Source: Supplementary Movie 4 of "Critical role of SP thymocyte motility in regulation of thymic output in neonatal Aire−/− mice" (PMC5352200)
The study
The authors ask how the transcription factor Aire affects the exit of T cells from the thymus at different ages, using Aire-/- mice and Aire+/+ littermates, and film thymocytes moving in thymic slices.

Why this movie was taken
It is the 6-week-old Aire+/+ condition, the control for 6-week-old Aire-/- slices and the older counterpart of 2-week-old slices. Sorted wild-type CD4 single-positive thymocytes labelled with CFSE (green) were loaded on the slice and left 3 h to enter; the medulla was filmed. Red is Dylight594-lectin, injected before sacrifice to label blood vessels. Two-photon stacks of 13-17 sections, 2.5 µm apart, were taken every 20 s, 50-80 µm below the cut surface, and volume-rendered. Single panel, no printed clock; scale bar 80 µm.

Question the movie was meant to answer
How do CD4 single-positive thymocytes move within the medulla of this slice, and how fast and how far?

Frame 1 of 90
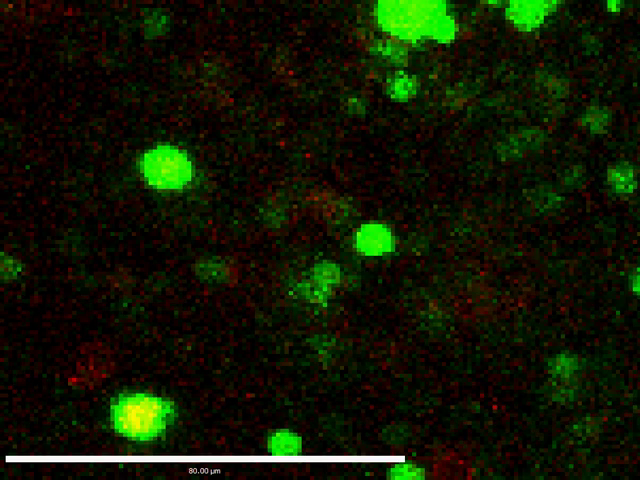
The cells being filmed are mature CD4 single-positive thymocytes that have entered the medulla of a 6-week-old Aire-sufficient thymus. From other work, such cells normally crawl by actin-driven amoeboid motility over a mesh of epithelial and dendritic cells, guided by chemokines such as CCR7 ligands. They scan self-antigens, some of them Aire-dependent, and eventually leave through vessels near the corticomedullary junction, largely under S1P control. Because the loaded thymocytes are wild type, the comparison with Aire-/- slices tests what the stroma does to their movement; this slice is the control.

Three hours after loading, CFSE-labelled thymocytes are present as scattered individuals, with a few crowded together at one edge of the field. The brightest are compact and nearly round, about 7-11 µm across, without an obvious leading edge or trailing uropod. That could mean they are pausing or tightly confined, but one frame cannot show motility, and saturated signal may hide thin protrusions. Dimmer profiles are probably deeper cells, cells with less dye, or possibly debris. Lectin marks only faint patches, with no clear vessel lumen, so contact with endothelium cannot be judged. Signal in both channels within one very bright thymocyte is more likely CFSE bleed-through than lectin uptake.

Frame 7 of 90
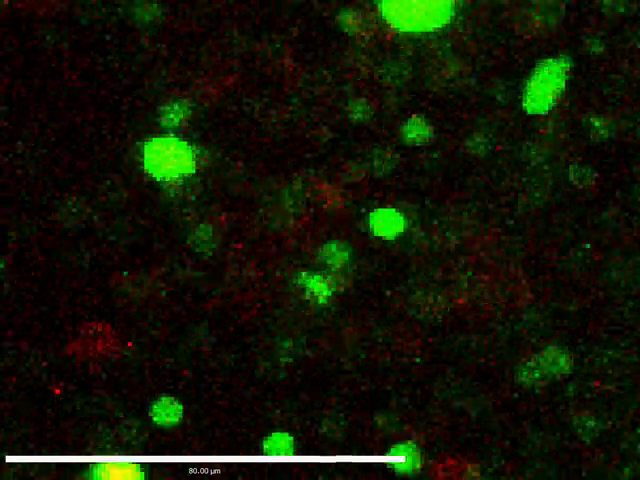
The medulla holds thymocytes in different motility states side by side: over these 2 minutes some crawl while others barely shift. One bright thymocyte leaves the crowd at the field edge and covers about 14 µm in 80 s, roughly 10 µm/min. It tapers forward, then stretches to about 13 by 6 µm, the polarised shape expected when actin pushes the front and myosin contracts the rear, though neither is labelled. The brightest dual-signal thymocyte travels at least 12 µm and stays fairly round until the field edge cuts it off, so a compact outline does not mean a cell is paused, as I had suggested. Its departure probably uncovers the dimmer cell left behind.

The isolated left-hand thymocyte and central cells make net shifts of only 2-4 µm, of which the tissue's own slow drift accounts for about 1 µm. They may be adhering to unlabelled stroma or scanning antigen. A dim thymocyte comes up beside the left-hand one, but overlap in depth could mimic contact.

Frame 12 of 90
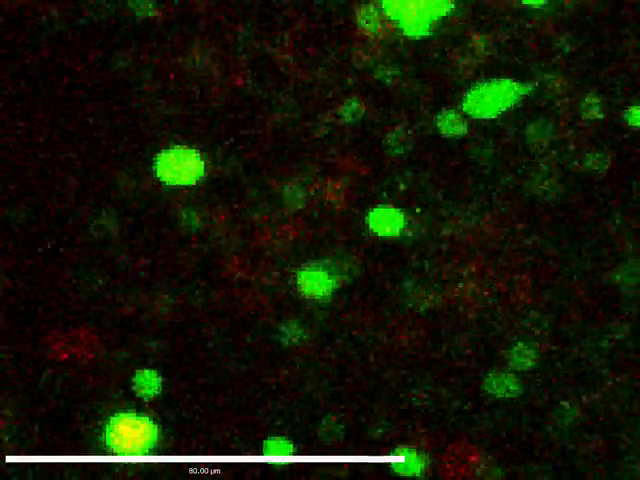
The polarised thymocyte crawls in stop-and-go steps. It first rounds up with little net movement, then pushes a narrow protrusion in the direction it later takes, hesitates, and covers about 8 µm in the last 20 s. Neighbouring cells stay put, so drift cannot explain this. Net travel is only about 11 µm in 100 s (roughly 6 µm/min), as pauses dilute the burst. It ends about 14 µm long with a pointed tail behind, probably a uropod squeezed forward by rear actomyosin contraction as adhesions release.

The burst brings it up beside a dimmer thymocyte that had itself shifted about 7 µm, mostly early on. The dual-signal thymocyte moves fully into view, passes very close to a smaller cell and then makes little further progress, while the smaller cell moves on. The left-hand thymocyte's dim companion is gone within 40 s, which argues against stable contact. That cell and the central bright one remain nearly stationary, perhaps held by unlabelled stroma.

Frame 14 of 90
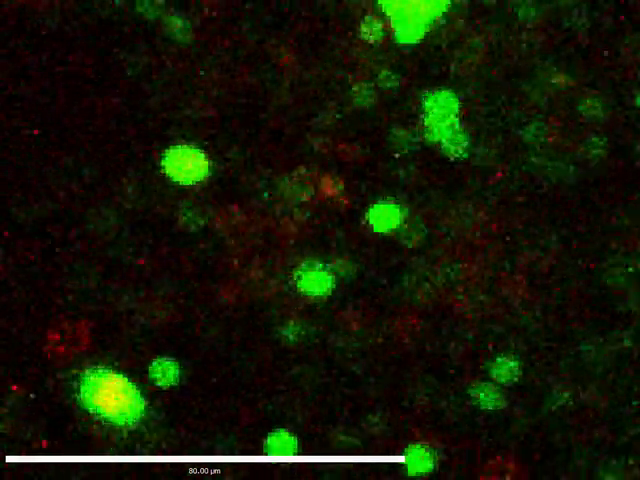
The medulla still lets thymocytes sprint: the dual-signal cell ends its pause, shifting only about 4 µm in the first 20 s and then about 9 µm in the next. That burst (roughly 25 µm/min) turns it sharply and stretches it to about 15 by 10 µm, probably through front extension with the rear yet to retract. Its pause was therefore a brief stop rather than arrest. It looks large for a thymocyte, perhaps because of saturation, though this speed makes a sluggish dye-laden phagocyte less likely.

The polarised thymocyte also continues, advancing about 6 µm away from its pointed end, which supports the uropod reading, while the tail retracts. It then becomes part of a two-lobed profile with its dimmer neighbour's position; contact, depth overlap or one bent cell all fit.

Two dim thymocytes shift about 4 µm side by side, perhaps along shared stroma. The left-hand and central cells move only about 1 µm, so tissue drift is small.

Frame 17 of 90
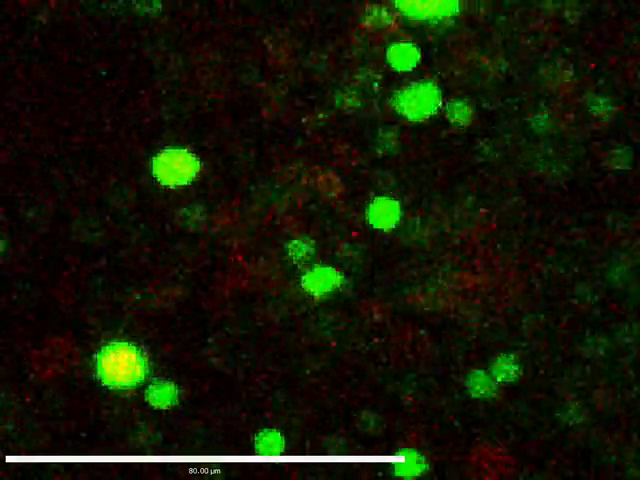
Fast crawling in this medulla does not always carry a thymocyte far. The dual-signal cell first finishes its stretch: it rounds up while moving a further 7 µm onward along its long axis, as expected if the rear retracts behind a front that held. That brings it against a rounded lectin-marked patch. It then backs off about 3 µm, turns sideways and covers 7 µm again. Over 60 s its path is roughly 18 µm (about 18 µm/min) for a net gain of only 6-7 µm. Repolarisation, perhaps on meeting an obstacle or probing nearby stroma, would explain the turn; the left-hand cell shifts only about 2 µm, so drift would not.

The two-lobed profile resolves into the bright polarised thymocyte and a dimmer one, ruling out one bent cell. They then move in broadly the same direction. Another thymocyte separates from the edge cluster, while a dim cell moves about 3-4 µm away from a nearly stationary central cell. The paired dim cells remain side by side, consistent with contact or shared anchorage, neither of which is directly visible.

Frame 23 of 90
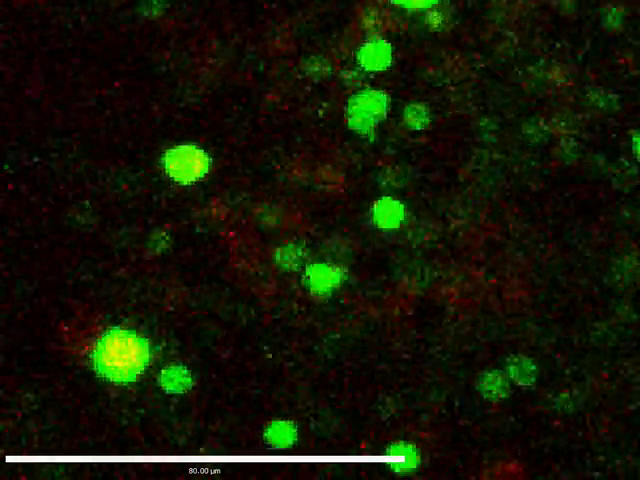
Thymocytes in this medulla differ in how much ground their crawling gains. The dual-signal cell only explores: it steps about 6 µm toward its smaller neighbour, then creeps back, covering roughly 18 µm in 120 s (9 µm/min) for a net gain of about 2 µm. The neighbour shifts around its flank, with centres only 7-13 µm apart and profiles touching at times before they separate. They may be colliding, or visiting the same unlabelled stromal cell; touching profiles do not prove contact.

The polarised sprinter, by contrast, keeps moving at roughly 8 µm/min and nets about 11 µm, with its dim companion shifting about 9 µm the same way. It dims, becomes lobed, then brightens with a narrow projection; depth change or overlap may contribute. It arrives beside a bright thymocyte from the edge cluster, which elongates, turns and rounds up, netting about 6 µm. The central cells stay put, so whole-field drift is excluded.

The lower central cell shifts under 1 µm with a different dim cell at its flank. The paired dim cells remain together.

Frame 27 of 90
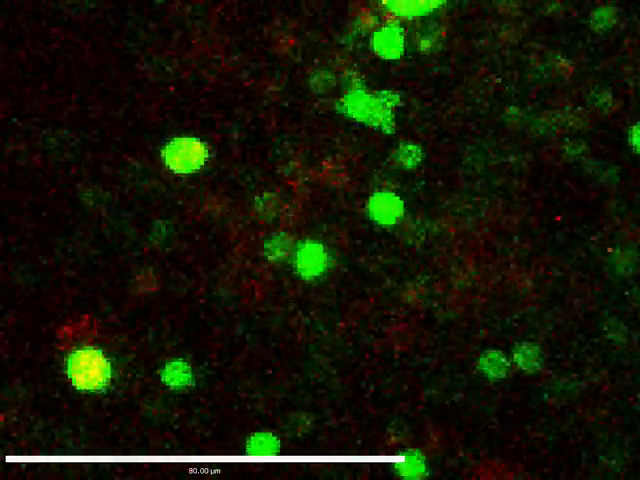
The medulla still keeps its thymocytes exploring locally, but associations between them are loosening. The dual-signal thymocyte moves until its profile meets its smaller neighbour, pauses, then reverses in two steps of about 6 µm. It travels roughly 20 µm in 80 s (15 µm/min) for a net gain of about 7 µm. The neighbour also goes out and back, ending near its start; their centres are now about 18 µm apart, which argues against stable attachment. The dual-signal thymocyte arrives beside the rounded lectin-marked patch. This is cell-sized, about 8-9 µm across, and no lumen is clear, so it could be a capillary in section or a lectin-binding cell. The thymocyte's smaller profile suggests a depth change.

By the edge cluster, the large former sprinter stretches and forks while gaining almost no ground, as expected if competing protrusions probe the stroma, although an overlapping cell could add a lobe. Its dim companion instead crawls away steadily, about 8 µm. Another thymocyte jumps about 6 µm toward the cluster and largely returns. The left-hand and central thymocytes net only 1-2 µm.

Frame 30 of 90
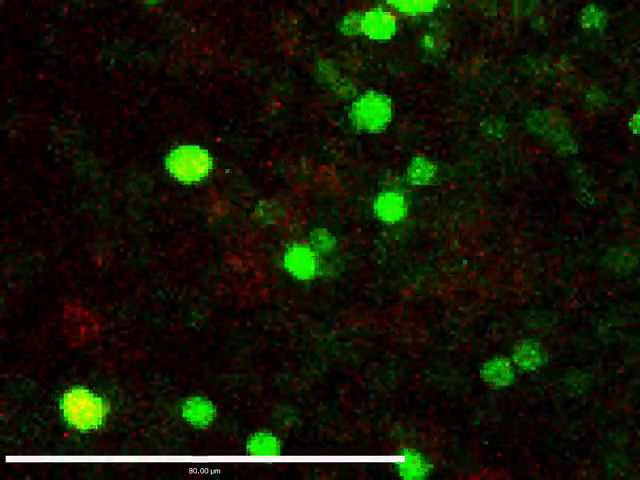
Thymocytes alternate between short bursts and stops in this medulla, and the dual-signal cell turns away from the lectin-marked patch without a visible stop. It leaves with a burst of nearly 8 µm in 20 s (about 23 µm/min), then almost halts. It ends roughly twice as far from the patch, so it was neither anchored there nor exiting. Its smaller neighbour jumps a similar distance over the same 20 s and slows too. The patch and a nearby thymocyte barely shift, excluding field drift; shared stroma or local tissue movement could explain the timing. Their gap widens to about 23 µm, further weakening any stable partnership.

The forked thymocyte, once the sprinter, withdraws its projections and rounds up, moving only about 1 µm: protrusions form and collapse without traction carrying it forward. The lower central thymocyte stays almost still while its dim partner appears to pass around it, mostly in the first 20 s, although overlap leaves its identity uncertain. The paired dim cells stay adjacent, and the left-hand cell shifts only about 2 µm.

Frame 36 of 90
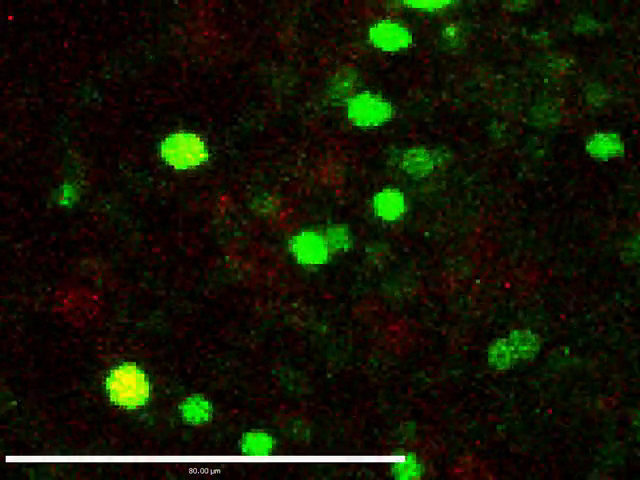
Thymocytes in this medulla keep re-exploring the same ground. The dual-signal cell works back toward its smaller neighbour in uneven steps: about 5 µm, a stall with a small reversal, then another 5 µm. It covers roughly 17 µm in 120 s (9 µm/min) for a net 10 µm. The neighbour swings back and forth to near its start, and their gap closes from about 23 to 14-15 µm. I read the earlier separation too firmly: it rules out continuous attachment, but not repeated encounters or shared stroma.

The previously forked thymocyte stretches and re-rounds again with under 1 µm net shift, so its protrusions still fail to give lasting traction, perhaps because it is anchored or confined. In contrast, a thymocyte entering from the side crawls steadily along a curve at roughly 7-8 µm/min.

The lower central thymocyte shifts only 3-4 µm while its dim partner swings around but stays adjacent. The paired dim cells also remain together, consistent with shared anchorage. A faint profile near the left-hand cell appears only at the end, perhaps entering the imaged depth.

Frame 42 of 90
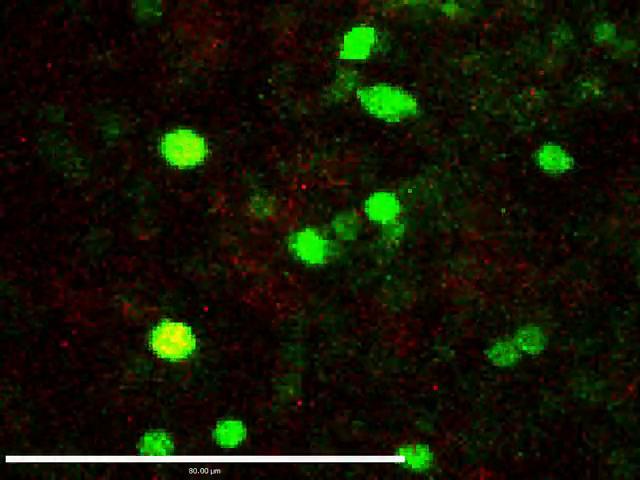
Individual thymocytes now convert motion into ground gained, but in different directions. The dual-signal cell barely moves at first, covers about 15 µm over the middle 60 s, then nearly stops, netting 13 µm in 120 s. Its smaller neighbour heads another way for about 11 µm, widening their gap from 14 to 21 µm and again arguing against a lasting bond. The side-entering cell keeps crawling, meandering about 20 µm for a net 10 µm.

The formerly forked thymocyte changes behaviour: in the last 40 s it stretches to about 12 µm, its front leading and its rear partly following, for a net gain near 4 µm. Frame 36's idea of lasting anchorage is weakened; its protrusions now seem to gain traction.

The left-hand cell and both bright central cells shift less than 2 µm, so drift cannot explain these paths. A dim cell probably slips past the upper central one, though overlap hides the passage. The lectin patch fades, more likely leaving the imaged depth than reflecting vessel loss.

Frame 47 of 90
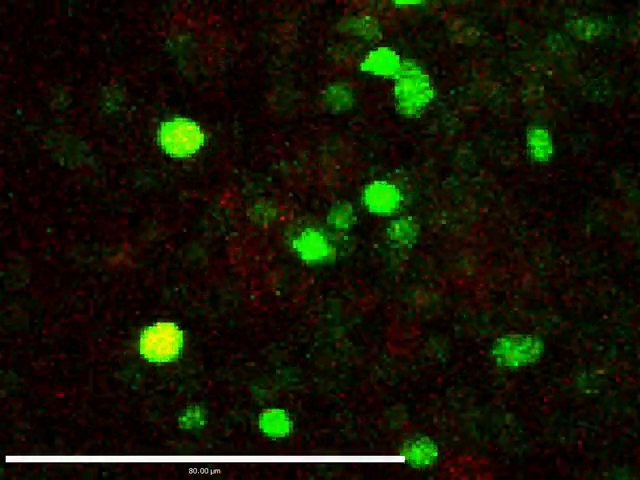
Protrusion and progress separate again in the formerly forked thymocyte: the front extended at frame 42 narrows and is withdrawn, so the traction I inferred was short-lived. The cell rounds, pushes out several corners, then settles on one tapered direction. It gains about 4 µm only in the last 20 s, ending beside a bright thymocyte that moved about 6 µm toward it. Competing fronts resolving into one polarity would explain this sequence; its late dimming suggests a depth change, so contact is uncertain.

The thymocyte far to its right shows turning more simply: it moves about 4 µm, pauses, swings its long axis roughly 90 degrees, then starts along the new axis.

Two small thymocytes beyond the dual-signal cell each net about 9 µm in the same direction, mainly between 20 and 60 s, perhaps along shared stroma. One dims, probably moving in depth. The dual-signal cell wanders about 9 µm for a net 2 µm, and the left-hand and central cells shift only about 2 µm, so drift is not enough. The paired dim cells now overlap into one profile, without proving tighter adhesion.

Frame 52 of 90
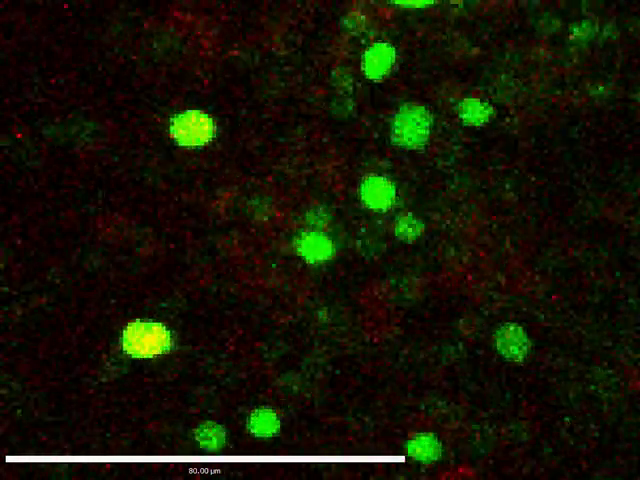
Directed and confined crawling now run side by side. The far-right thymocyte that reoriented at frame 47 follows its new axis: it starts slowly, peaks near 17 µm/min at mid-interval, then slows, travelling about 16 µm for a net 14-15 µm in 100 s. One polarity seems to be holding, unlike the local wanderers; what guides it is not visible.

The formerly forked thymocyte first edges back toward the bright cell, then reverses. It gains about 6 µm in 20 s while stretching, and re-rounds as forward progress stops. Their gap opens from about 9 to 15 µm, so any frame-47 contact was brief and traction is available intermittently.

The two brightest left-hand cells each shift about 3 µm in opposing directions, while the two bright central cells net under 1.5 µm, arguing against drift as the cause. The paired dim cells separate into two lobes, pivot and merge again into one smaller profile, so overlap or depth change explains their fusion better than tighter adhesion.

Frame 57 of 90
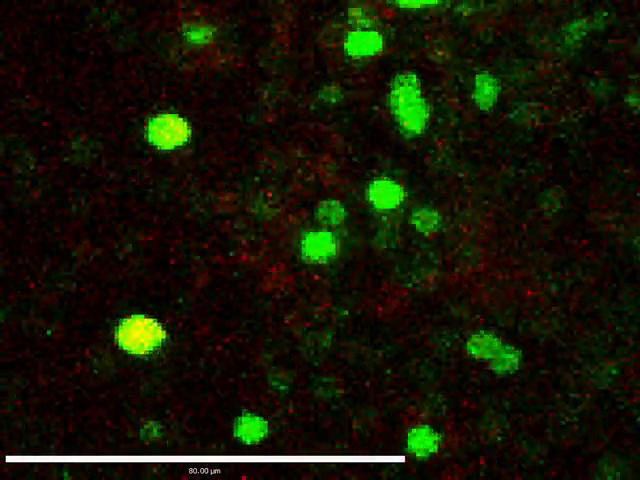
Thymocytes continue to switch between confined and productive crawling. The formerly forked cell first extends a narrow projection, pulls it in, then advances about 4 µm the opposite way and ends stretched to about 13 by 7 µm. A failed front or a trailing uropod could explain the projection; one polarity then probably prevailed.

The small cell to its right, probably frame 52's directed crawler, runs out about 7 µm, stalls, turns and sets off again, covering roughly 15 µm for a net 5 µm. If so, its polarity persisted only briefly.

A dim thymocyte at the lower edge travels steadily, about 12 µm in 100 s, fastest mid-interval, and fades, probably changing depth. Its brighter neighbour nets only 3 µm. The upper left-hand cell creeps 5 µm, while the lower goes out and back. The two bright central cells net only about 1 µm, so drift is small.

The paired dim cells show as two lobes again, supporting overlap rather than fusion.

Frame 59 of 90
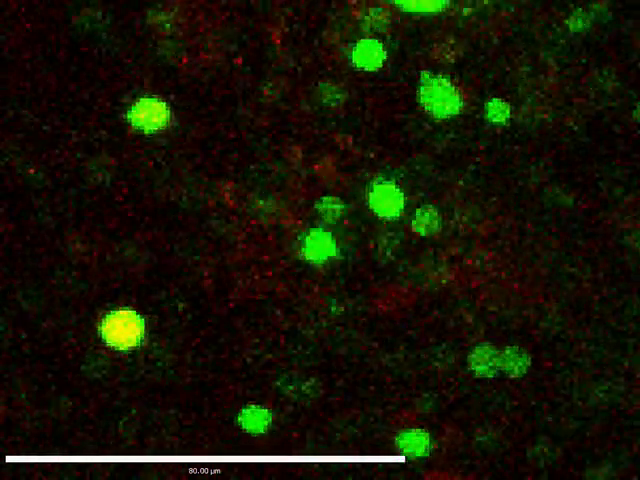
A thymocyte's elongated shape does not reliably set its course in this medulla. The formerly forked cell, stretched at frame 57, moves mostly sideways to that axis, about 2.9 and then 3.4 µm (roughly 9 µm/min), while it shortens and leaves a small point behind. A new front probably formed on its flank and the old ends were withdrawn, with the point perhaps a uropod. The single prevailing polarity I suggested at frame 57 therefore did not last.

The small cell to its right does move along its long axis, bursting about 5.5 µm in 20 s (16 µm/min), then rounds up and almost stops.

The two brightest left-hand cells net about 5 and 4 µm in broadly the same direction. Because the lower central cell does not move, whole-field drift is excluded, though local tissue movement is not. The upper central cell only wobbles out and back. The paired dim cells pivot and stay adjacent, still compatible with shared anchorage.

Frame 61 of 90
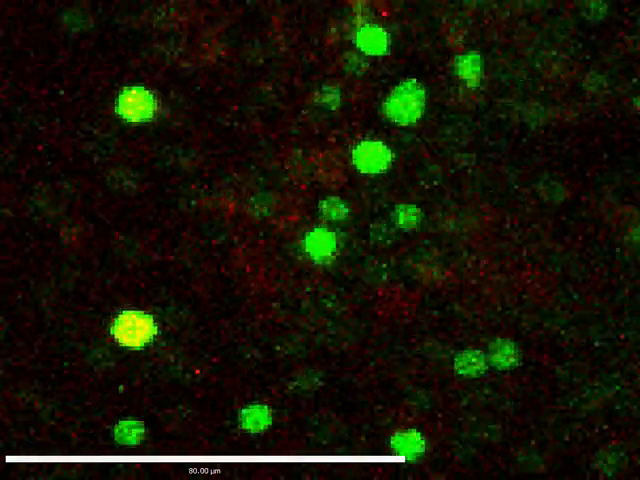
A long pause in this medulla is not stable arrest. One of the two bright central thymocytes, until now almost stationary, bursts nearly 7 µm along its long axis in 20 s (about 20 µm/min), then slows to about 2 µm and ends broader across its path, as if its front had stalled. The other stays within 1 µm, so drift is excluded, and any anchorage of the runner to stroma was reversible.

The formerly forked thymocyte gains about 5 then 3 µm. It pushes out two corners midway, then retracts them into a single taper, again resolving competing protrusions. The small cell beside it probably reverses and sprints about 10 µm in 20 s, though a cell swap in depth is possible.

The left-hand cells now move in opposing directions, which weakens the local tissue movement I allowed at frame 59. The paired dim cells overlap, then part and pivot while shifting together. Below the left-hand cells, a thymocyte brightens almost in place, probably moving into the imaged depth.

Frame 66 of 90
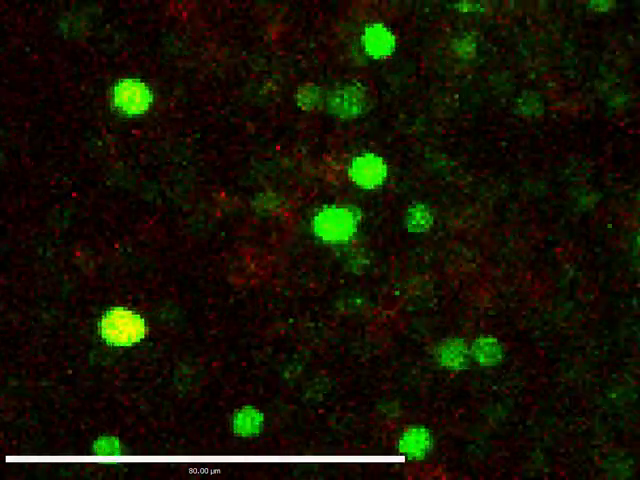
A covered path and ground gained diverge sharply between neighbours in this medulla. The small thymocyte beside the formerly forked one runs out, turns and comes back, travelling roughly 23 µm in 100 s (about 14 µm/min) for a net 4 µm. It dims on the way back, so it is probably also changing depth.

The formerly forked cell instead makes about 12 µm of net progress. It becomes lobed, shows a lobe on the side it then takes, covers over half that distance between 40 and 60 s, and rounds up. The lobe was probably a front that held traction, although an overlapping cell could add to it. Its strong dimming suggests crawling to a different depth. It passes a bright central thymocyte, which shifts toward it and then backs off about 6 µm in 40 s; contact or independent turning would both fit.

The bright central cell below crawls about 5 µm upward, mostly late, and hides its dim partner. The paired dim cells shift 3-4 µm together, while others move differently, so drift alone cannot explain these paths.

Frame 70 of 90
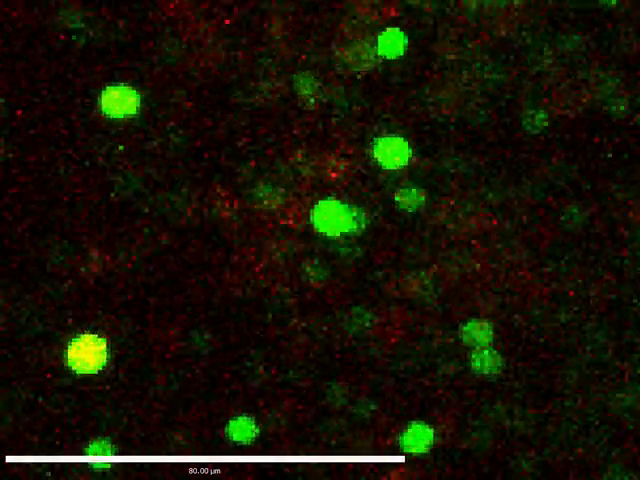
Thymocytes in this medulla still make fast bursts without holding a course. The lower left-hand cell, with signal in both channels, starts slowly, jumps nearly 8 µm in the next 20 s (about 23 µm/min), backs up and turns. It covers roughly 17 µm in 80 s for a net 9 µm and stays nearly round, so this motility needs no obvious elongation. The upper left-hand cell moves only in the last 20 s, and two cells near the lower edge net 1-2 µm, so drift is small.

The upper bright central cell gains about 6 µm, mostly in the first 40 s, while the lower one stays within about 2 µm and its dim partner reappears on its flank. One of the paired dim cells swings about 6 µm around its slower companion, mainly late, consistent with adhesion between them or to shared stroma. The dimmed cell above, probably the formerly forked one, moves on and becomes more diffuse, supporting a depth change. The top bright cell stretches briefly, then retracts its tail and rounds, gaining little ground.

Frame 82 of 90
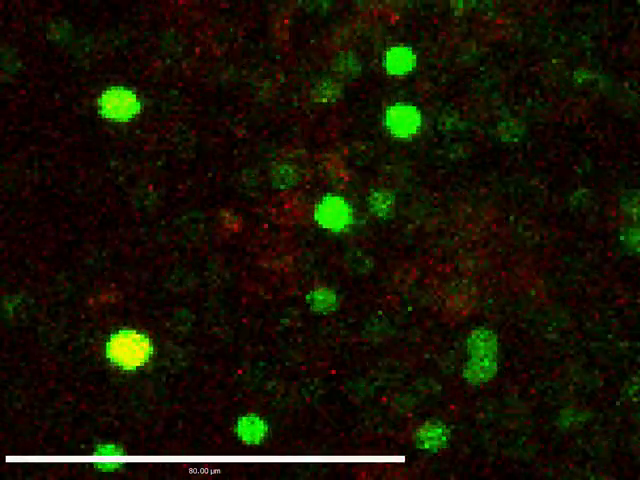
Thymocytes in this medulla keep moving for minutes without dispersing, and attachments that looked durable turn out to be breakable. The dual-signal cell backs up about 4 µm, returns to its start, bursts about 7 µm onward, hesitates and creeps further: at least 22 µm of path in 240 s (6 µm/min or more) for a net 8-9 µm. Repeated repolarisation would explain this. It stays fairly round, stretching only slightly at the end.

The dim partner long seen beside the lower bright central cell leaves its flank. It is probably the cell that emerges below early on and ends about 17 µm from that flank, though passage under the bright cell hides its identity. The bright cell nets only 1 µm, so whatever holds it did not hold both.

The upper central cell jumps about 6 µm mid-interval, narrowing its gap to the top cell from 22 to 12 µm. The paired dim cells pivot one way and back while netting under 2 µm, strengthening the case for a shared tether. The upper left-hand cell goes out and back, so drift is small.

